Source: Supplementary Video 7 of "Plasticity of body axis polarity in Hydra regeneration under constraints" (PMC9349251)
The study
The authors cut tissue rings from the body of Hydra, follow them singly or fused in pairs in different orientations, and ask how the polarity of the body axis is set during regeneration and how actin fibres are organised meanwhile.

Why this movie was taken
It is the single, unfused ring, a reference for the fused pairs. The animal is transgenic Hydra vulgaris (AEP) expressing lifeact-GFP, which labels actin filaments in the ectoderm; in the intact animal the ectodermal fibres run parallel to the body axis. After cutting, a caged dye (Abberior CAGE 552) was uncaged at the ring's oral (originally head-facing) end; the dye stays in the cells where it was activated. Left panel: projected lifeact-GFP (grey). Right panel: overlay of lifeact-GFP (green) and dye (blue); the legend gives the sides the other way round. Spinning-disk confocal; only the side facing the objective is seen, and the sample can turn. Clock: hours:minutes after excision, 02:00 to 46:50, about 10 min per frame. Scale bar length not given in the available text.

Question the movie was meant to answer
How are the ectodermal actin fibres arranged over time in a single excised ring, and where does the labelled oral tissue end up?

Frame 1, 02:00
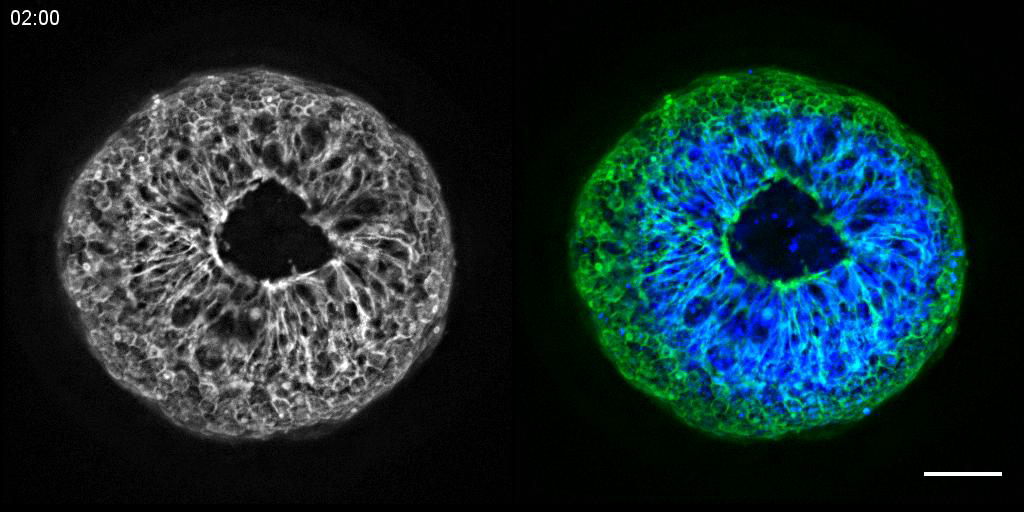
The system is a ring of Hydra body wall, a tube of two epithelial layers, ectoderm and endoderm, separated by mesoglea and surrounding the gastric cavity. In the intact animal, ectodermal epitheliomuscular cells carry basal actin fibres along the body axis, while endodermal fibres, known from other work, run around it. A ring has lost both head and foot, so it must seal two open ends and then rebuild each. The experiment asks whether the fibres keep their inherited order through this, and whether the dye-marked oral cells stay at one pole and mark where the head arises.

At two hours the ring is still open, and we look almost straight down on its oral end: dye-bearing cells form a broad collar around the opening, with unlabelled, more aboral tissue at the periphery. Lifeact-GFP is concentrated along the wound margin, which fits an actin cable that could draw the opening shut, though one frame cannot show contraction. Around it, actin-rich strands converge radially on the opening, as axial fibres would if the body wall were bending inward; some may instead be borders of stretched cells. Further out, cortical actin outlines compact, polygonal ectodermal cells, so fibre order there cannot be judged.

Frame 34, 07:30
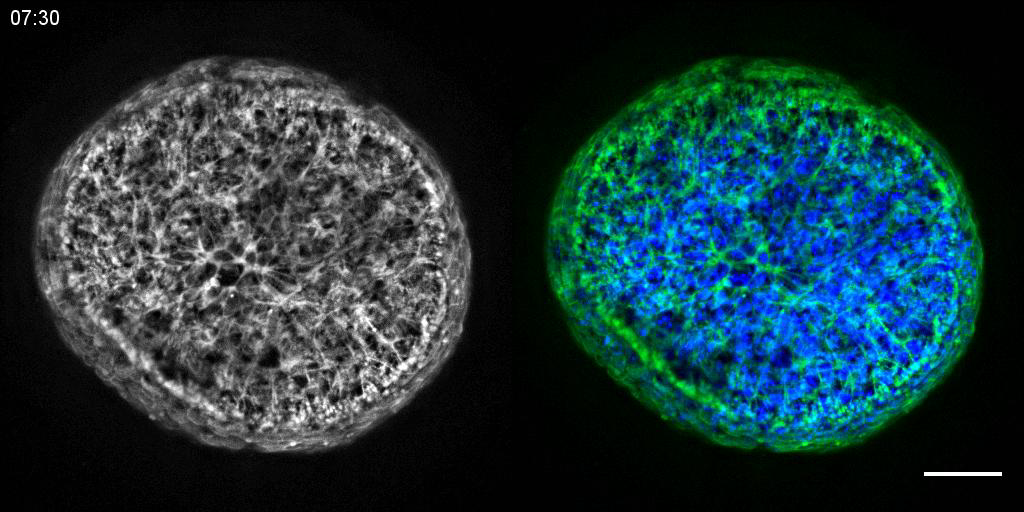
The ring has sealed its oral end and begun to swell as a closed sac. The fast step came first: the opening lost about 95% of its area by 02:30, and by about 03:50 its edges met at an actin-rich focus. This supports a contractile margin, though crawling or tissue bending could contribute. The dye-bearing cells now form a continuous cap over the closure, so the oral tissue stayed at its own end. The projected area rose gradually by about 14% from 02:00 to 07:30, as expected if the cavity takes up water; sealed Hydra spheroids are known to inflate osmotically [PMC8664257].

From about 04:40 to 06:40 fine, closely spaced fibres became clear toward the flank, pointing at the closure, as inherited axial ectodermal fibres should. At 07:20–07:30 that order is harder to follow: actin-outlined cells with short strands surround the closure, the cap is a tangled mesh, and the dye-bearing tissue fills more of the profile (about 66%, against 61% shortly before). The cap is therefore probably stretched for a moment. In other work, contracting ectodermal fibres repeatedly stretch the tissue at such actin foci [PMC11925399]. True disorder of the cap remains possible. The aboral end is out of view.

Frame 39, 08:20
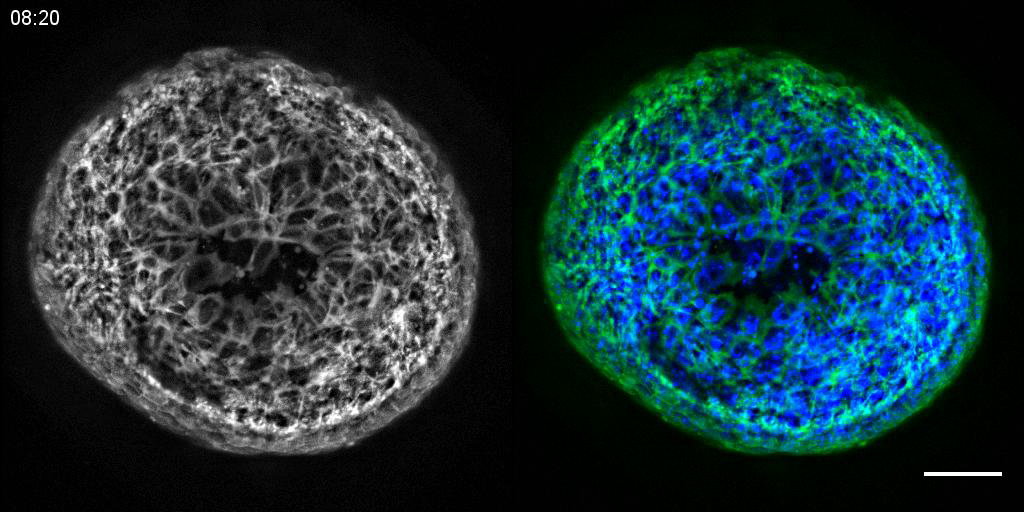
The sealed oral end is being stretched hard and seems to have given way: after 08:10, within one 10-minute step, a ragged dark gap appeared at the closure. Actin-rich strands border and cross it, small dye-bearing bodies lie inside, and the surrounding cap cells look larger, thinner and more clearly outlined. The dye-bearing cap spread from about 61% to 68% of the profile while the whole profile grew by about 6%, so the strain is concentrated on the oral cap. Rupture of the young seal is likely. In other Hydra work, contraction of ectodermal fibres focuses stretch on actin foci, and osmotically inflated spheroids rupture there, mostly at the future head [PMC11925399]; contraction itself is not reported here. The outline has not shrunk yet, so release of cavity fluid is unproven. The small bodies may be shed cells or fragments.

Before this, from 07:40 to 08:10, closely spaced radial fibres were clear again around the flank. The tangle at 07:30 was therefore a passing state, probably a smaller stretch, not lost order. At 08:20 the radial pattern is hidden again, while dye-bearing cells still surround the oral end.

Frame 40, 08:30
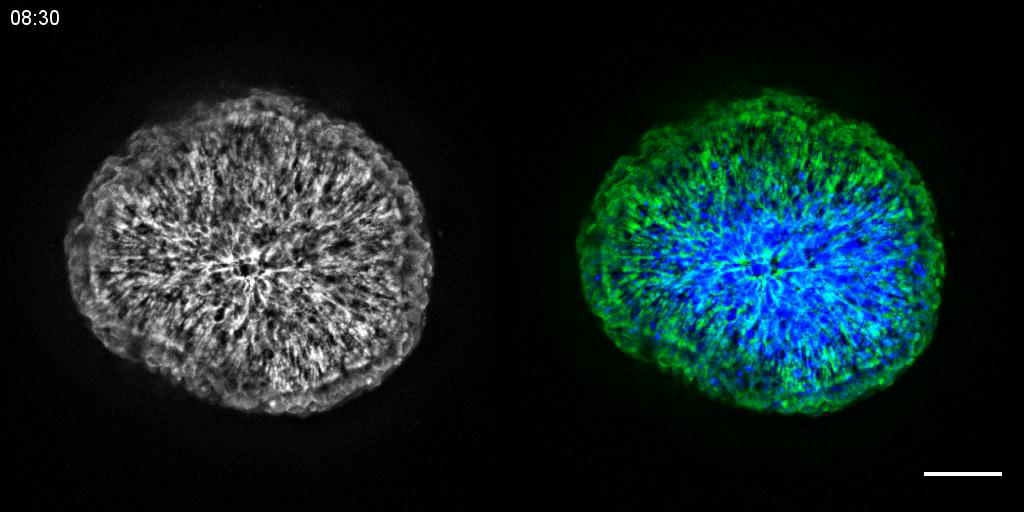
The tissue has collapsed and drawn its oral opening almost shut within one 10-minute step. The projected outline is about a fifth narrower and roughly a third smaller in area, and the margin has become scalloped, as slack ectoderm would. Coming straight after the gap, this strengthens the case for rupture: the stretched wall probably recoiled or contracted and expelled cavity fluid through the failed seal. Lengthening along the unseen depth axis could explain some of the shrinkage, but not so easily the preceding gap.

Actin-rich strands now converge on a small focus with a few tiny dark spaces, so a watertight seal is not certain. Closely spaced radial fibres run from near this focus to the flank, so the tangle at 08:20 was probably stretch or focus hiding an order that survived the rupture. The dye-bearing cells have drawn into a denser cap around the focus, reaching further down one flank, and still mark the original oral end.

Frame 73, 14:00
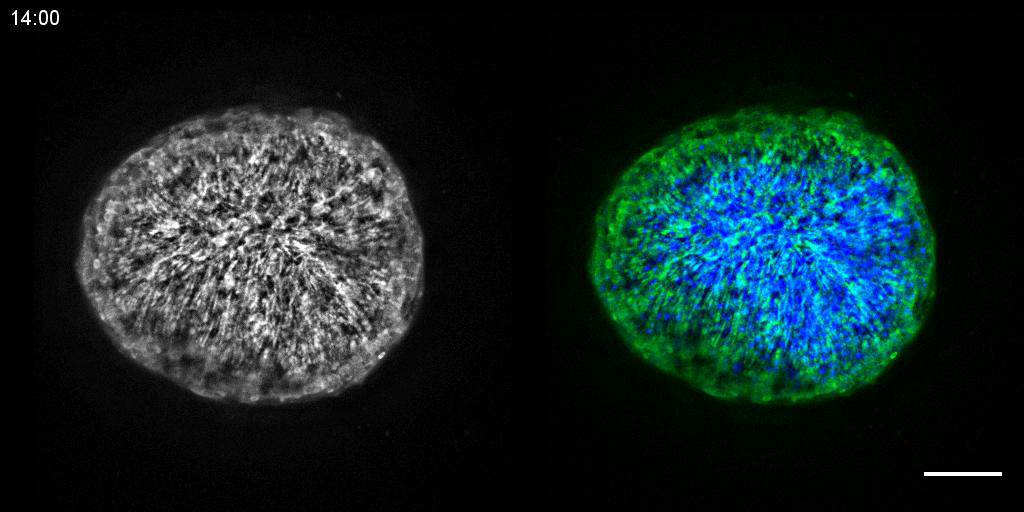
The oral cap resealed, was stretched again, and the sac collapsed a second time without losing its radial actin order. Small dark spaces still interrupted the closure at 10:20, but by 11:20 they were no longer distinct, and by 12:10 the scalloped margin had smoothed, as a refilling cavity would make it. At 12:20 the cells at the centre of the cap became large and thin-looking with clear actin outlines, and the dye-bearing cap spread from about 56% to 63% of the profile. By 12:30 the projected area had fallen by a fifth, the margin was scalloped and one flank had buckled. This repeats the sequence of 08:20–08:30 on a smaller scale, so contraction followed by fluid loss through a small rupture is probable. No open gap is resolved, but in other Hydra work such holes reseal within about ten minutes [PMC11925399].

Radial convergence, hard to trace over the cap at 11:20–12:10, had returned by 13:00 and now shows as long fibres fanning across one flank, with short, less aligned strands at the centre. Such a fan fits inherited axial fibres; in other work an aster-like arrangement marks the future head site [PMC11925399]. Dye-bearing cells still cover this pole, with no head structures visible yet.

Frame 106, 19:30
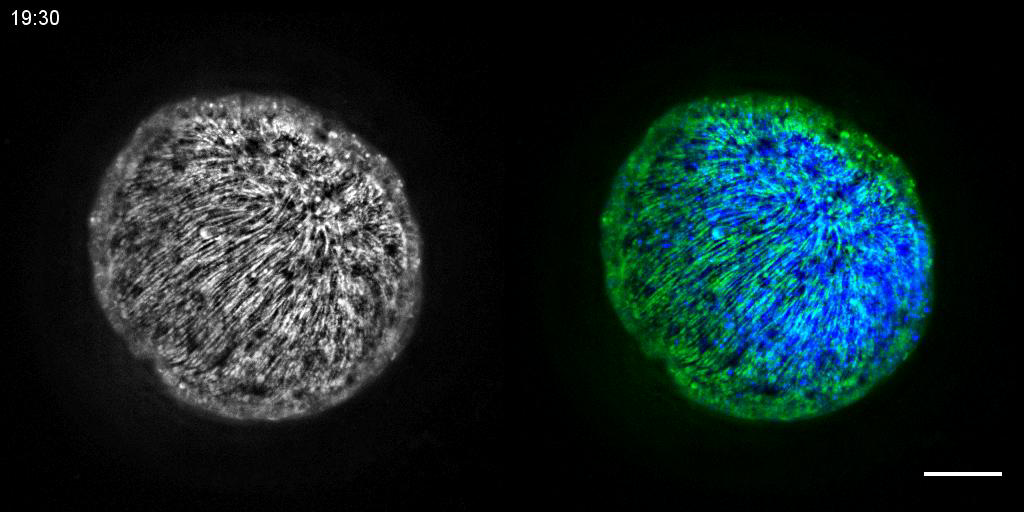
The regenerating sac went through a further stretch and collapse, then refilled and rolled, and its ectodermal actin still keeps one axial order. Between 14:50 and 15:10 its projected area grew by almost a fifth, and at 15:10 the middle of the dye-bearing cap showed enlarged, actin-outlined cells. By 15:30 the area had fallen by about 22%, the margin was scalloped and one flank folded inward. As at 08:20 and 12:20, contraction that stretches the cap and then expels fluid would explain this, although no gap is resolved. The radial fibres were clear again by 15:20. The profile slowly regained about a sixth of its area after 16:30 and was nearly round and smooth by 18:40, as a refilling cavity would make it.

The actin focus shifts off-centre, mostly between 16:40 and 19:30, and the dye-bearing cap shifts the same way, as expected if the whole tissue turned rather than the cells rearranged. On the newly exposed flank, long, nearly parallel fibres run from unlabelled, more aboral tissue into the dye-bearing tissue and curve toward the focus, so one alignment spans both regions. Around the focus, strands stay short and less ordered, with no tentacle buds visible.

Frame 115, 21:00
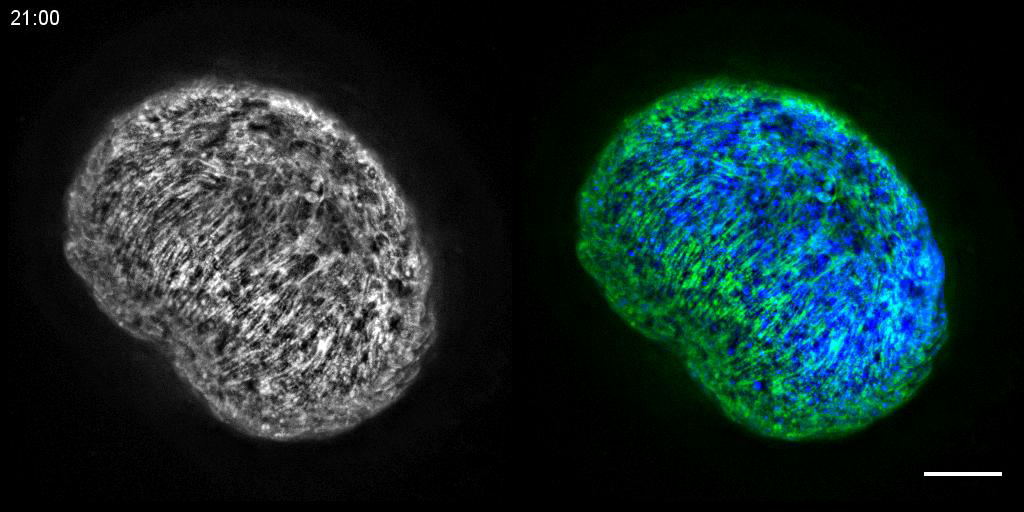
The regenerating tissue squeezed its middle, turned, and then probably contracted along its axis while stretching its oral cap. At 20:10 it was briefly drawn out along the fibres into an oral and an aboral bulge with a waist between them, and by 20:20 it was round again. Relaxed longitudinal muscle with contraction of the circular endodermal fibres, not labelled here, would do this. Around this time the oral focus rolled toward the edge, exposing a flank of long, parallel fibres that continue from unlabelled tissue into the dye-bearing region. Dye-bearing spots are scattered in this flank.

Between 20:50 and 21:00 the profile became shorter along the fibres and wider across them, with a deep fold on the aboral-facing flank. Shortening of the longitudinal ectodermal fibres would produce this. The projected area is about 7% larger, not smaller, and the dye-bearing tissue spread from about 50% to 59% of the profile. The cap shows a mesh of actin-outlined cells, as at 08:20, 12:20 and 15:10, so it is probably stretched, though turning toward us adds to the spread. The flank fibres look short and broken but keep their direction. No head structures are visible.

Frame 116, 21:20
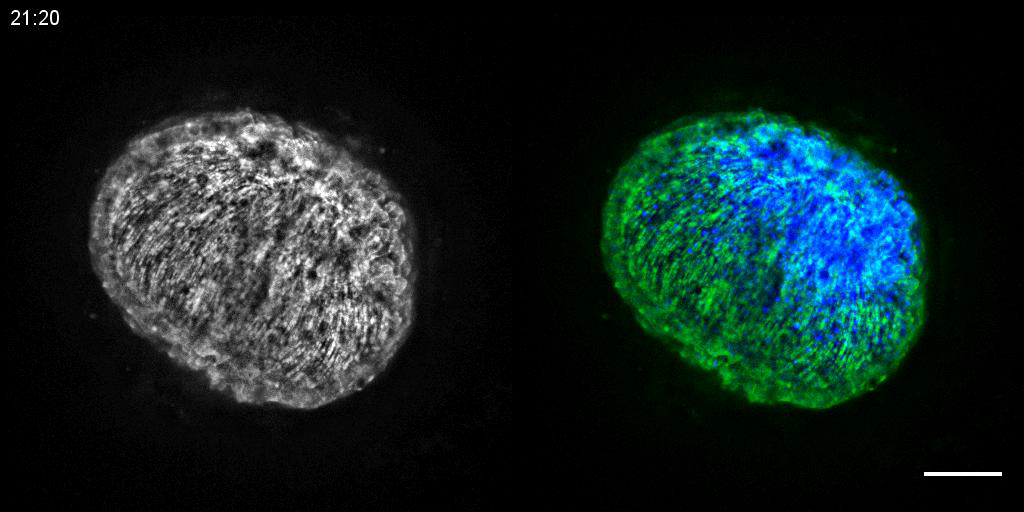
The regenerating tissue has now collapsed, probably by expelling cavity fluid. Its projected area fell by roughly a quarter in 20 minutes, the deep aboral-facing fold opened out, and the margin became scalloped, as slack ectoderm would. The contraction inferred at 21:00 may have raised the pressure that forced fluid out. No gap is visible, so a leak remains a guess, and lengthening along the unseen depth axis could account for some of the loss. In other Hydra work, regenerating tissue repeatedly inflates and deflates in this way.

The dye-bearing cells have drawn into a denser, smaller cap, through tissue shrinkage and perhaps some turning. Around it, flank fibres look short and thick but remain closely aligned and fan toward the cap from two sides, so axial order survived this change as it did at 08:30. The cap itself still looks coarse and bumpy, so its fibre order remains untested. No tentacle buds are visible.

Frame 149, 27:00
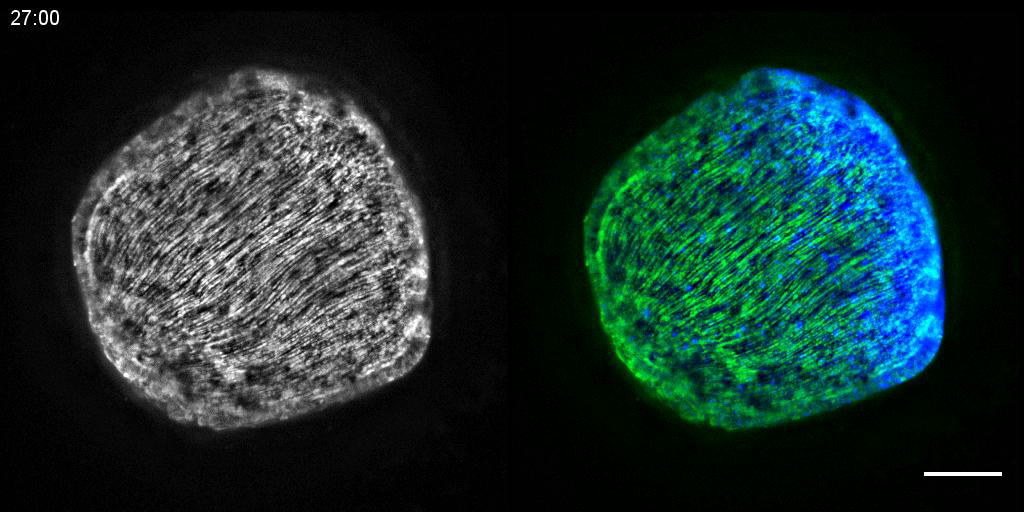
The regenerating tissue has slowly reinflated, and has begun to lengthen along its fibre axis in brief episodes. The projected area grew by roughly a third without another collapse, as expected if the resealed cavity took up water. The short, thick fibres of 21:20 became long and fine by 25:00, which supports a passing contracted state, although more of the flank now faces us.

Between 25:10 and 25:30 the nearly round body became about 1.4 times longer than wide along the fibres, with a blunt oral end and a tapering aboral end, and it was almost round again by 25:50. It lengthened similarly at 26:20 and shortened by 27:00. Circular endodermal contraction with longitudinal relaxation would stretch it, and contraction of the ectodermal fibres would restore it, so the muscle layers probably already act as antagonists along one axis. The body also swung round a little as it changed shape.

One nearly parallel fibre array still runs from unlabelled tissue into the oral dye-bearing tissue, which lies at the edge with its focus hidden. Scattered dye-bearing spots in the flank may be migrating cells or dye-filled fragments. The oral side showed blunt corners from 24:10; they changed with posture and may only be folds.

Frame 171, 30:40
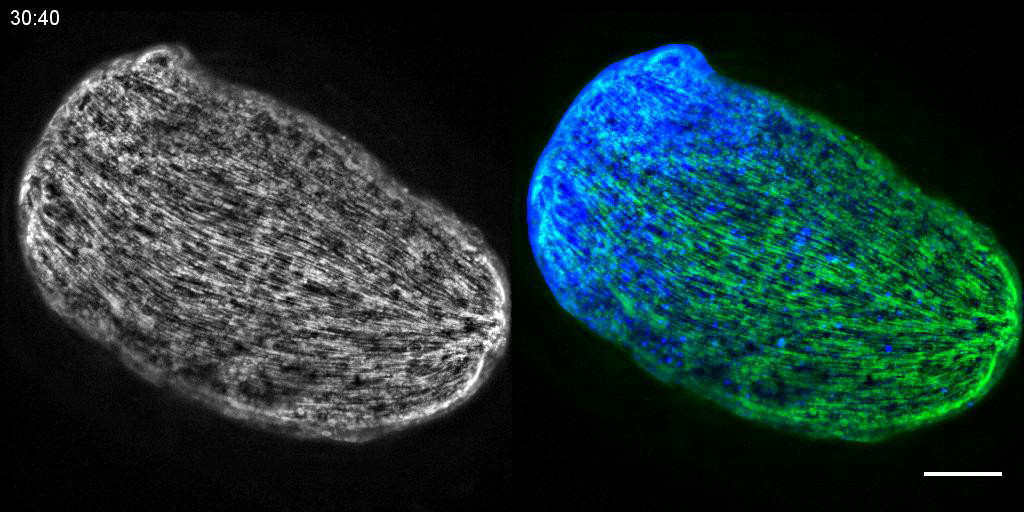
The regenerating tissue repeatedly lengthens and shortens along its one axis while continuing to swell, and its aboral pole has come into view. It was already elongated at 27:10, nearly round by 28:10, and elongated from 28:30. At 29:40 and 30:20 it abruptly became short and broad, with a dent at the oral end, and each time it lengthened again by the next frame. At 30:40 it is about 1.5 times longer than wide. Alternating contraction of the longitudinal ectodermal and circular endodermal fibres (the latter not labelled here) would explain this, so the elongation is a reversible posture rather than proven growth. Meanwhile the projected area rose by about a quarter, probably from water uptake.

From 28:50 long fibres run from the dye-bearing oral tissue through the flank and converge on an actin-rich focus at the unlabelled end. This is probably the healed aboral wound and the likely foot site, though no foot marker is available. At 30:40 fibres also gather toward the oral edge. The two poles thus keep their original positions.

The oral shoulders are broad, and a small dye-bearing bump stands out on one at 30:40. A tentacle rudiment is possible, but so is a contracted fold. Dye-bearing spots remain scattered along the flank.

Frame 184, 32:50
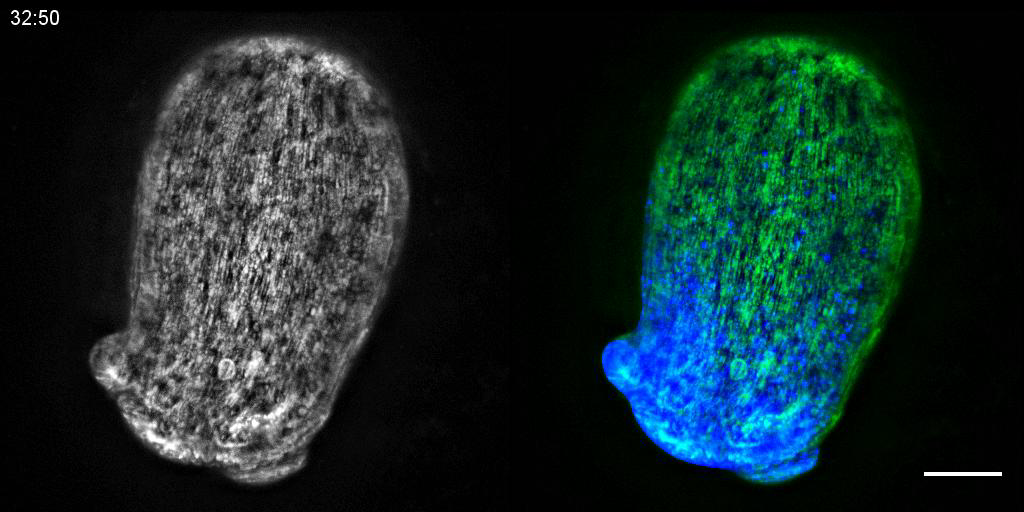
The regenerating tissue contracted strongly along its axis and then collapsed, probably by expelling cavity fluid. From 30:40 to 31:10 it became shorter and wider at unchanged projected area, as contraction of the longitudinal ectodermal fibres would produce. Then, between 31:10 and 31:20, the projected area fell by a third in one step and the margin became scalloped. This is the largest drop since 08:30 and ended the slow swelling that had continued since 21:20. No gap is visible, so the exit is unknown. From 31:00 to 31:20 axial length fell by about a third with no change in width.

The body then partly refilled, and between 32:30 and 32:50 lengthened, narrowed and swung round. Longitudinal relaxation and circular endodermal contraction would explain this.

Axial fibres stayed parallel throughout, though they now look shorter and broken, and the dye-bearing cells still occupy the oral end. The bump of 30:40 had flattened by 31:00. Several dye-bearing lobes stood out at 32:10 and 32:20, with fibres curving around them, but were faint at 32:30. At 32:50 a rounded, actin-rich knob stands out on one side of the oral end and a smaller lobe on the other. They are probably tentacle buds, if they persist.

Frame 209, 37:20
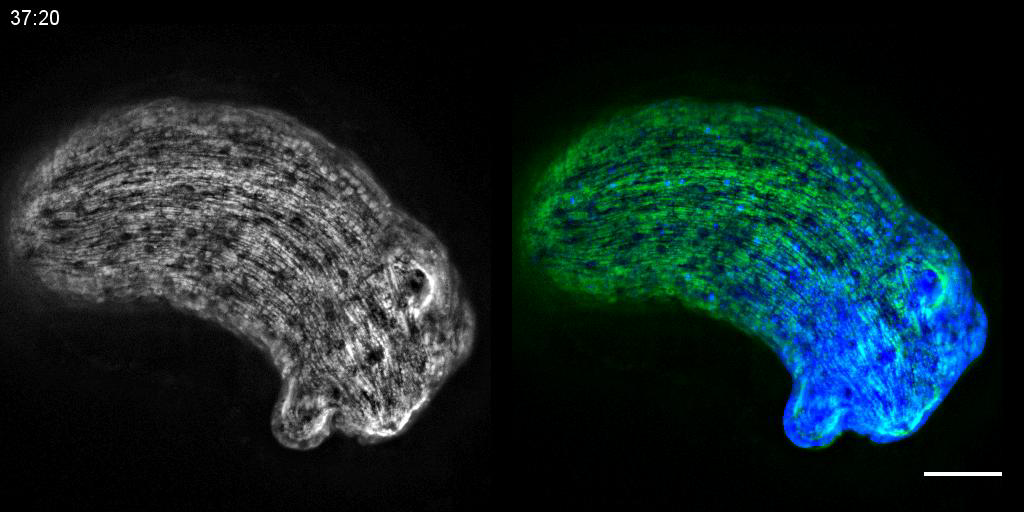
The ring has rebuilt a polyp-like body that bends, and its oral tissue is now probably forming a head. The dye-bearing knob at the oral end flattened to a corner at 33:40 but was round again by 34:00 and stayed, which makes a tentacle bud much likelier than a fold. Across the oral end, actin fibres curve around a second site by 33:40; it looks hollow from about 34:10 and is rim-bordered at 37:20, probably another bud seen obliquely. The oral dome beyond the buds is the likely hypostome, though no mouth is distinguishable. The originally oral cells thus appear to build the head at their own end.

The column curled into a C toward the knob at 34:00, looked short and compact at 34:50, perhaps contracted or tilted, and was extended again by 35:00. It curled toward the knob at 36:20–36:30, the opposite way at 36:40, straightened by 37:00, and has bent toward the knob again at 37:20. One-sided contraction of the longitudinal ectodermal muscle probably produces these bends, with rolling contributing; long, parallel fibres follow them. At 36:40 the aboral pole puckered around an actin-rich focus, consistent with a contracted foot site.

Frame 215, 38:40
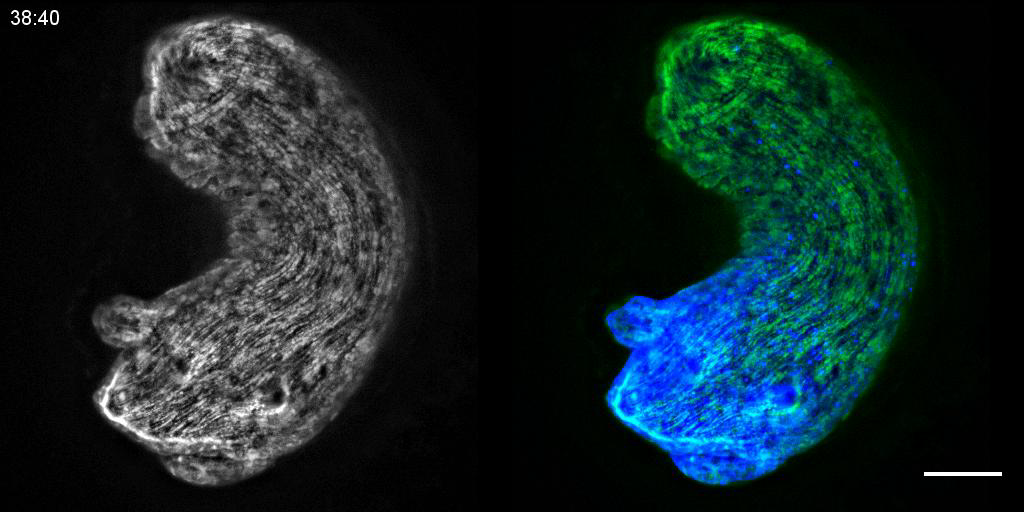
The regenerated column now works as a bendable muscular body, with its inherited axial fibres probably serving as the working longitudinal muscle. By 37:30 it had straightened, shorter and broader. It bent toward the rim-bordered bud by 38:10, was straight again at 38:20, and by 38:40 had curled strongly toward the knob. With both buds as landmarks, these are reversals of bending rather than rolling alone, making the same reading likelier for 36:40–37:20. Ectodermal fibres probably contract on one side and relax on the other: parallel fibres follow each bend, and the concave aboral flank at 38:40 is scalloped, like compressed tissue.

Both dye-bearing buds persisted through every posture, which strongly supports early tentacles. Fibres swirl around another oral site at 37:50, perhaps a third bud, though it is less distinct later. At 38:40 an actin-rich line separates a dye-bearing lobe at the oral end, possibly a fold at the hypostome or another bud. The unlabelled aboral end has tilted into view, with fibres curving around its probable foot site.

